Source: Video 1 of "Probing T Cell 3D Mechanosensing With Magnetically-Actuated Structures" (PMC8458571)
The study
The authors place mouse naïve CD4+ T cells, isolated from C57BL/6 spleens, on arrays of flexible elastomer (PDMS) pillars and vary the pillars' stiffness, by elastomer formulation or by a magnetic field acting on nanoparticle-loaded pillars, to test how T cells respond to rigidity.

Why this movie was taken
It is the live example of one cell on a Soft (S) array, made of the softer PDMS mix (Young's modulus about 1 MPa), without nanoparticles or magnetic field. Pillars are 6 µm tall and 1 µm wide, 2 µm apart centre to centre in a hexagonal array, coated with Alexa Fluor 568 streptavidin carrying anti-CD3 and anti-CD28 antibodies. The single greyscale view shows the pillar tops; the channel is not stated but is probably the fluorescent pillar coating. Live imaging was done in the half hour after seeding, one frame every 15 s; the printed clock (MM:SS) runs from 00:00 to 25:15. Scale bar 5 µm.

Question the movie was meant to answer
Do pillar tops near a T cell move compared with background pillars, and if so when, in which direction and for how long?

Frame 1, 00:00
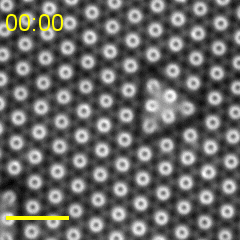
A naïve CD4+ T cell touching these pillars meets a mimic of an antigen-presenting cell: anti-CD3 engages the T cell receptor complex, and anti-CD28 supplies costimulation. In other pillar experiments, mouse CD4+ T cells on anti-CD3 pull pillars toward their centre with about 200 pN each, and CD28 signalling roughly doubles traction (PMC4753286). Each PDMS pillar works as a tiny spring, so sideways movement of its top reports the net local pull. On pillars, the cell can also push protrusions down between them and grip in three dimensions. The movie asks when, where and for how long one cell bends this softer array. The cell itself is unlabelled here, so its presence is inferred from the pillars.

The array already appears to be under inward load at clock zero, which therefore need not be first contact. Six neighbouring pillars form a compact triangle, with inner tops roughly 1.6 µm apart instead of 2 µm. The three corner tops lean farthest inward and look smeared, consistent with tilting. Contraction by a small, rounded cell probably explains this, and the diffuse signal between pillars may mark the cell or gathered coating. The surrounding lattice is regular, except that two pillars beside one side of the triangle already lean outward by 0.1–0.2 µm. Another disturbed group lies at the field's lower edge. Pillars stuck together during preparation could look similar; later movement or relaxation would argue for active cell force.

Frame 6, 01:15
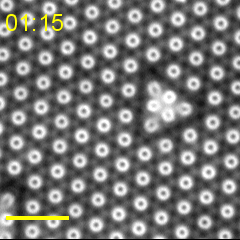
The cell is still tightening its grip: all six pillar tops creep inward over these 75 seconds, while the surrounding lattice keeps its place. The corner tops travel about 0.1–0.2 µm, and the spacing among the three inner tops falls from about 1.6 to 1.4 µm. For ideal bending beams of this size and stiffness, each corner would need roughly 0.1 nN of extra pull. The pulls nearly balance, because the group's centre hardly shifts, so the cell is squeezing the pillars together rather than dragging them one way.

This gradual, convergent movement favours active force over pillars that were already stuck, and fits myosin contraction and inward actin flow pulling on anti-CD3-bound receptors. Neither is labelled, so that link is inferred. The group at the lower edge also shifts, probably under another cell. The signal between the gripped pillars brightens, perhaps as coated tops crowd together, but background rings brighten too, so this need not mean more coating.

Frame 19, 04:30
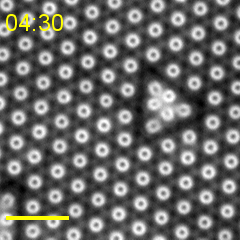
The cell keeps its hold on the six pillars without letting any go, but its pull has slowed and become less even. The three inner tops draw in only slightly, from about 1.4 to 1.3 µm apart, over more than twice the time of the earlier squeeze. Of the corners, two shift toward each other by roughly 0.1–0.2 µm while the third barely moves. Pillar stiffness probably now nearly balances contraction.

A second traction site is developing beside that shortened side. Two pillars just outside the triangle, which already leaned outward by 0.1–0.2 µm early in the movie, begin to draw toward each other at about 02:30. Their gap narrows from about 2.1 to 1.8 µm, each shifting by roughly 0.15 µm (about 0.1 nN for ideal beams), and a faint haze grows beyond them. They converge without moving toward the triangle, so the main contraction is not simply dragging them in. The cell has probably extended a protrusion that grips anti-CD3 sites there, although a second, unlabelled cell would look the same.

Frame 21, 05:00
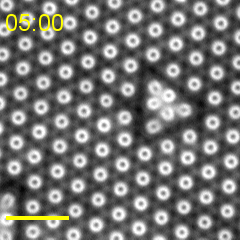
The cell keeps its main grip nearly steady while the small pulls around it shift. The six clustered pillars neither close in further nor relax measurably, as expected if contraction is close to balance with pillar stiffness.

At the second site, the two pillars that had been drawing together part by about 0.1 µm, mostly in the first 15 seconds, though both still lean away from the triangle. That weakens the earlier idea of a steadily growing pinch there. Any protrusion has probably partly released or redirected its pull.

Along another side of the triangle, a neighbouring pillar leans roughly 0.05 µm farther outward, only about 0.04 nN for an ideal beam and close to what can be resolved. Thin protrusions probing and pulling beyond the main contact could explain such small, changing outward leans. The cell body wedging between pillars and pushing them, or an unseen neighbouring cell, could do the same.

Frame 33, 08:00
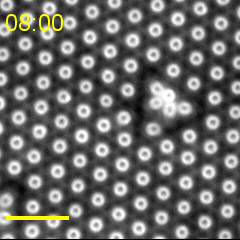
The cell first eases, then squeezes five pillars harder while turning its pull on the sixth, so the near balance inferred at 05:00 was a pause. At 05:15 most tops slip back together by up to 0.1 µm and the inner spacing widens to about 1.4 µm. From 05:45 the three inner tops close to about 1.15 µm; the one between the two facing corners moves farthest, about 0.3–0.4 µm (roughly 0.25 nN for an ideal beam). With tops about 1 µm wide, pillar-to-pillar contact may soon help hold them.

Between the easing and the tightest squeeze, the cell probably made a brief outward probe. Around 06:00–06:30, the two pillars at the second site and the neighbour on another side smeared and leaned about 0.15–0.25 µm farther from the triangle. By 07:00 much of this extra lean had reversed, as elastic pillars do when a load falls. One corner pillar then separates from the cluster, partly because its inner neighbours are drawn away. It keeps nearly the same lean, about 0.5–0.6 µm, but swings from pointing toward the triangle's centre at clock zero to pointing along its edge. Its load has therefore turned rather than gone. Shifting protrusions and contraction refocused elsewhere could explain this, but pushing by the cell body, or a second cell, could also cause the outward leans.

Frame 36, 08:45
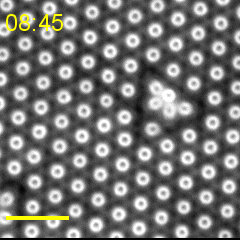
The cell loosens its grip slightly across the cluster, so the tightening seen at 08:00 has stopped. The three inner tops part by only about 0.05 µm, to about 1.2 µm, mostly within 15 seconds, led by the tops that had moved farthest. That is about 0.04 nN less pull per pillar for ideal beams. The separated corner springs back toward its rest position by just under 0.1 µm, so its lean falls to about 0.5 µm while its direction stays the same; the other corners change by amounts near the resolution limit.

The pillars still lean well inward, so contraction has eased rather than ended, probably through a dip in myosin pull or turnover of some receptor–actin links. It is the second small easing, about three minutes after the one at 05:15. The easy parting also argues that contact between tops has not locked them together.

Outside the triangle, near the separated corner, a pillar recovers about 0.1 µm of its outward lean, consistent with a fading protrusion pull or less pushing by the cell body.

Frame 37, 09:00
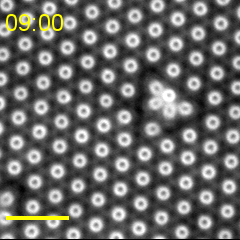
The cell holds its loosened grip almost unchanged over these 15 seconds, so the easing seen at 08:45 has paused rather than run on into release. The three inner tops stay about 1.2 µm apart, and the separated corner, which had just sprung back slightly, keeps its remaining lean of about 0.5 µm. Contraction and pillar stiffness are probably close to balance again at a slightly lower load, although one frame interval cannot show whether this will last.

The inner top opposite that corner shifts away from it by no more than about 0.05 µm, around 0.04 nN for an ideal beam and near the resolution limit. That top also brightens, possibly because a change in tilt or height brings more of its coated surface into focus; this does not by itself show stronger pull or more antibody. Away from the cell, the pillars stay in place, and their slight dimming together is probably an intensity-scaling or focus effect.

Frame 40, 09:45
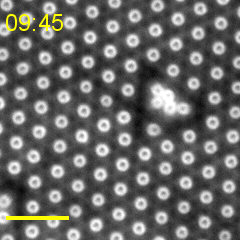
The cell is squeezing again, so the balance at a lower load inferred at 09:00 was only a brief pause. All three inner tops draw closer, from about 1.2 to 1.0–1.1 µm apart, closing steadily over the 45 seconds. The inner top lying between the two corners on the cluster's far side from the fixed inner top travels farthest, about 0.2 µm (roughly 0.15 nN for an ideal beam), and the two firmly held corners follow by about 0.15 µm. The separated corner also bends about 0.1 µm further, to roughly 0.6 µm. It still points along the triangle's edge, so its gap to the cluster widens even as its load rises. All six pillars are therefore loaded more strongly at once, as expected if one contractile network pulls them.

Such easing and re-tightening suggests pulsed myosin contraction, or fresh coupling of actin flow to anti-CD3-bound receptors; neither is visible. In B cells gripping antigen-coated gels, myosin-driven pulses recur about every 170 seconds (PMC6599028). The tops, about 1 µm wide, now nearly touch, so contact may begin to resist closing and distort force estimates. Focus softens slightly in the last frame, which exaggerates the crowding a little; the merged brightness probably reflects crowded coating, not necessarily more antibody. The separate lower-edge pair also tightens, probably under another cell.

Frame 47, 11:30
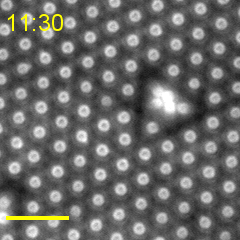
The cell is holding its main squeeze while turning and partly easing its pull on the separate corner. The five clustered pillars stay packed together with no clear net movement. The corner's top, after little change up to 10:00, steps about 0.15 µm by 10:15 and then keeps creeping, for a total of about 0.2 µm by 11:30. The move swings its lean from along the triangle's edge back toward the cluster. It also shortens the lean by roughly a fifth to a quarter, about 0.1 nN less for an ideal beam. The cell is therefore steering its pull at this pillar while giving up some of it.

A quick step followed by slow creep suggests that one actin–receptor link or protrusion let go while others, pulling from a different direction, took up the load; none of these is visible. A viscous cell cortex settling after the step would also creep. Surrounding pillars keep their places. Rings blur across the field, indicating a focus change, so the wider haze around the cluster need not mean cell spreading or extra coating.

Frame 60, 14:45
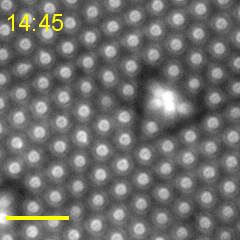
The cell holds its main squeeze for more than three minutes: the five clustered pillars stay packed with no net movement that can be told apart from blur. The separate corner is not quite still. It creeps a further 0.08 µm or so, mostly before about 13:30, with its lean staying near 0.4 µm and swinging on toward the cluster. The adjustment that began with the step at 10:15 therefore slows over a few minutes and settles.

Free elastic pillars would spring back within a frame if released, so something must keep opposing their stiffness. Sustained myosin tension through anti-CD3-bound receptors probably does, with actin links renewed as others break. However, the clustered tops now nearly touch, so contact may limit further closing and sticking between them could carry some load. The separate corner pillar is better evidence for continued pull, and its slow turning suggests a load that is still being redistributed.

Neighbouring pillars shift by less than about 0.1 µm, giving no clear sign of new outward probing. Softer rings and wider halos across the array reflect focus drift, not cell spreading.

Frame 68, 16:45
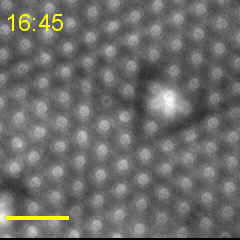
The cell keeps its squeeze for two more minutes, with no movement that can be separated from the flicker between frames. The five clustered pillars stay packed, and the separate corner pillar, whose slow creep had died away by about 13:30, now keeps its inward lean. Neighbouring pillars stay near their places, so there is no clear new outward probing.

The early phase of tightening, easing and re-tightening has therefore given way to a long, nearly constant load. Because the corner pillar still stands apart from the cluster, contact between tops cannot explain its lean. Steady myosin tension through continually renewed receptor–actin links is the likelier cause, although a passive tether of membrane or adhesive coating could also hold a pillar this still.

The cluster looks softer and dimmer at 16:45, but so does the whole array, abruptly in the last frame, so focus loss rather than release or lost antibody explains it.

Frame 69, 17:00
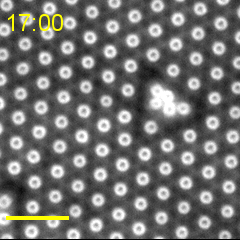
The cell still holds its squeeze, with no step or release that can be resolved over these 15 seconds. Sharper focus now lets each top be judged separately and confirms that the softness at 16:45 was optical. The five clustered tops remain about 1.0–1.15 µm apart, so they are essentially touching, and about as tightly packed as at 10:00 in similar focus. The separate corner pillar still leans roughly 0.4 µm inward from its expected lattice position, about 0.3 nN for an ideal beam.

That corner stands about 2 µm from the nearest clustered tops, so contact between tops cannot be holding it. Its lean, nearly steady since about 13:30, fits sustained myosin tension through receptor–actin links, though a passive tether remains possible. Within the cluster, contact or sticking may share the load, so its lean no longer translates simply into cell force. Much of the haze around the gripped pillars has gone with refocusing, so it was not evidence of spreading or gathered coating. Neighbouring pillars keep their places, giving no sign of new probing.

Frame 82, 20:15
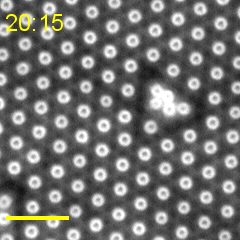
The cell keeps its squeeze for another three and a quarter minutes, with no pillar moving beyond the flicker between frames. The five clustered tops stay essentially touching, and the separate corner pillar keeps its inward lean of about 0.4 µm, nearly steady for almost seven minutes since its slow creep ended. Neighbouring pillars show no new outward probing, and the lower-edge group is also still.

The cell is probably in a near-isometric phase, with tension matching pillar stiffness so that force persists without further bending. In B cells pulling on antigen-coated gels, contractile energy likewise grows for about five minutes and then levels off, although pulses continue there (PMC6599028). Myosin and renewed receptor–actin links could sustain this, but early in the movie the load rose and fell by visible steps, and that unevenness is now missing. Such stillness leaves more room for a passive hold: tops stuck together in the cluster, and a membrane or coating tether at the corner. Position alone cannot separate these.

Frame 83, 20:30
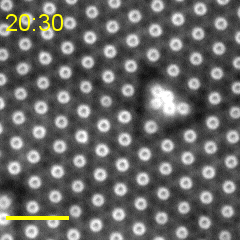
The cell neither tightens nor lets go over these 15 seconds, so the long hold simply continues. The five clustered tops stay packed, and the separate corner pillar keeps its inward lean of about 0.4 µm. Several earlier steps, including the easing at 08:45, happened mostly within a single frame interval, so a similar loss of pull on the corner should have shown here. Either tension still balances pillar stiffness or a passive tether holds the corner; this interval does not favour one over the other.

The cluster looks softer and its halo broader, but upright pillars far from the cell also lose contrast while staying in place. A small focus change explains this better than cell spreading or release of coating, and the crowded tops probably show more haze because their blur adds together. Neighbouring pillars give no sign of new probing.

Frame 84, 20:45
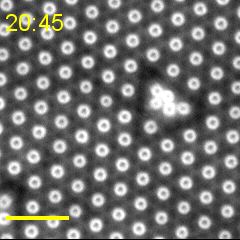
The cell's grip stays unchanged over these 15 seconds, with no resolvable tightening, slip or release. The five clustered tops remain about 1.0–1.15 µm apart, and the separate corner pillar keeps its inward lean, nearly steady for about seven minutes since its slow creep ended. Neighbouring pillars stay in place, so there is still no sign of new outward probing.

Contrast recovers on both the gripped pillars and those far from the cell, which supports the focus explanation for the softness at 20:30. With sharper focus, each clustered top shows its own outline, several with a dim centre, so the coating still sits on separate tops and has not visibly been pulled into one shared mass. The cell therefore probably still has anti-CD3 to hold on each pillar. Steady myosin tension through those bonds would explain the hold, but sticking within the cluster and a passive tether at the corner remain possible.

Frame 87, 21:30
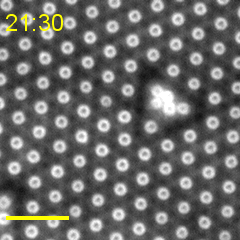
The cell's hold continues unchanged: no gripped pillar tightens, slips or springs back over these 45 seconds. The five clustered tops stay packed together, and the separate corner pillar keeps its inward lean, nearly steady for about eight minutes since its slow creep ended. Its immediate neighbours also keep their places, so the cell gives no sign of fresh probing beyond the main contact.

The individual outlines in the cluster blur together again by 21:30, but pillars far from the cell dim and soften in the same frames, so a focus or intensity change explains this better than loss of antibody or a tighter squeeze. One pillar several rows away shows a slight smear on one side. The same side extension was visible when focus was soft between about 11:45 and 14:45, and vanished when it sharpened, so it is probably a fixed flaw in that top or its coating, not a new pull. The balance between steady myosin tension and passive sticking or tethering remains unresolved.

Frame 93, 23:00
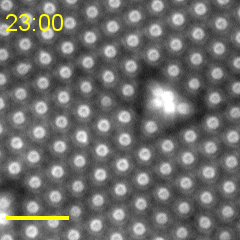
The cell keeps its long hold for another 90 seconds, with no pillar tightening, stepping or springing back. The five clustered tops stay packed, and the separate corner pillar keeps its inward lean, nearly steady for more than nine minutes since its slow creep ended. Pillars around the contact also keep their places, so the cell shows no sign of new probing. Near-isometric myosin tension still fits, but so does sticking within the cluster with a passive tether at the corner. The cluster's haze spreads while halos grow around upright pillars everywhere, so this is focus drift rather than cell spreading.

The distant pillar's side extension grows clearer as focus softens, just as it did earlier in the movie, while its main body stays in place. That supports a fixed irregularity of the pillar or its coating, so it gives no evidence of force from this cell or another.

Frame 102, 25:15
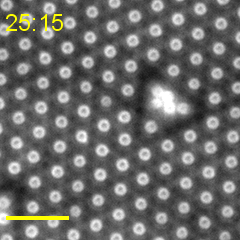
The cell keeps its grip to the end of the movie, with no tightening, step or release over these 135 seconds. The five clustered tops stay packed, and the separate corner pillar has kept its inward lean nearly steady for more than eleven minutes since its slow creep ended. Individual tops and upright pillars sharpen together, so refocusing explains the smaller haze.

Overall, the cell pulled nearby pillars inward, eased and re-tightened during the first ten minutes, turned its pull on one corner over the next few, then held them all while most background pillars stayed put. This fits early contractile remodelling followed by a near-isometric contact. However, the load was already present at clock zero and never disappears, so its full duration is unknown. Without a release or myosin inhibition, continued tension cannot be separated from sticking or tethering.

The distant pillar's side extension fades again as focus sharpens at 25:15, as expected of a fixed flaw in that top rather than a moving load.

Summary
A T cell binds anti-CD3 and anti-CD28 on the pillar tops, and its receptor-coupled actin and myosin probably generate the pull, though none of these is labelled. Each pillar resists like a spring, so its bend reports net force. At 00:00 six pillars already leaned inward, with inner tops about 1.6 µm apart. The cell tightened them quickly to 1.4 µm by 01:15, then slowly, eased at 05:15, and squeezed them to about 1.15 µm by 08:00. Meanwhile a few neighbours leaned outward, two of them slightly from the start, most strongly around 06:30. The cell eased again by 08:45 and squeezed harder by 09:45. Five pillars then stayed packed until 25:15.

The sixth, a corner, was never let go. Its lean swung from the cluster's centre toward the triangle's edge by 08:00, stepped part of the way back at 10:15, crept until about 13:30 and then stayed nearly still at about 0.4 µm. The long hold fits near-isometric tension, but sticking or tethering could also sustain it.

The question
Yes: pillar tops near the inferred cell move, while most background pillars stay in place. Six bend mainly inward, toward a shared centre, and finish roughly 0.3–1 µm from their estimated rest positions; small outward leans appear beside them. Clear movement occupies the first ten minutes (compare 00:00, 01:15, 08:00, 08:45 and 09:45), with slow turning of one corner until about 13:30, and a hold follows (14:45, 20:30, 25:15). Ideal-beam forces of about 0.2–0.6 nN per pillar are of the order reported for mouse CD4+ T cells, about 200 pN on anti-CD3 and roughly double with CD28 (PMC4753286).

The movie answers the question partly. Movement and direction are clear, but bending precedes the first frame and outlasts the final one, so onset and total duration are unknown. The unlabelled cell, and contact between tops, also limit how much of the late hold can be called active force.

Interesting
First, fluctuating pull gives way to a long hold. The two early easings, near 05:15 and 08:15, are about three minutes apart, close to the 170-second myosin pulses of B cells (PMC6599028), but two events cannot establish a rhythm. The hold could mark a stable contact, or pillars becoming stuck. I am confident of the change but not its cause. Adding blebbistatin or latrunculin during the hold should release pillars held by myosin or actin, while stuck ones would stay bent.

Second, the corner pillar's lean rotates by about 60° and then back by about half, while its size changes much less. The cell may steer force by gripping another face of the pillar. I am moderately sure of the rotation, less of the mechanism. Actin and membrane labels with fast three-dimensional imaging would show whether a protrusion changes position first.

Third, neighbours lean outward while the main group is squeezed inward, and one near the corner keeps roughly 0.2 µm of lean to the end. Protrusions pulling, the cell body pushing, or another cell could explain this; my confidence in any one is low. In the companion movie on a Hard array, initially upright pillars around an inferred embedding cell are displaced outward by 0.6–0.9 µm by 10:00, so wedging by a cell body is possible in this system. Membrane imaging would separate the explanations, and Arp2/3 inhibition would test for branched-actin protrusions.

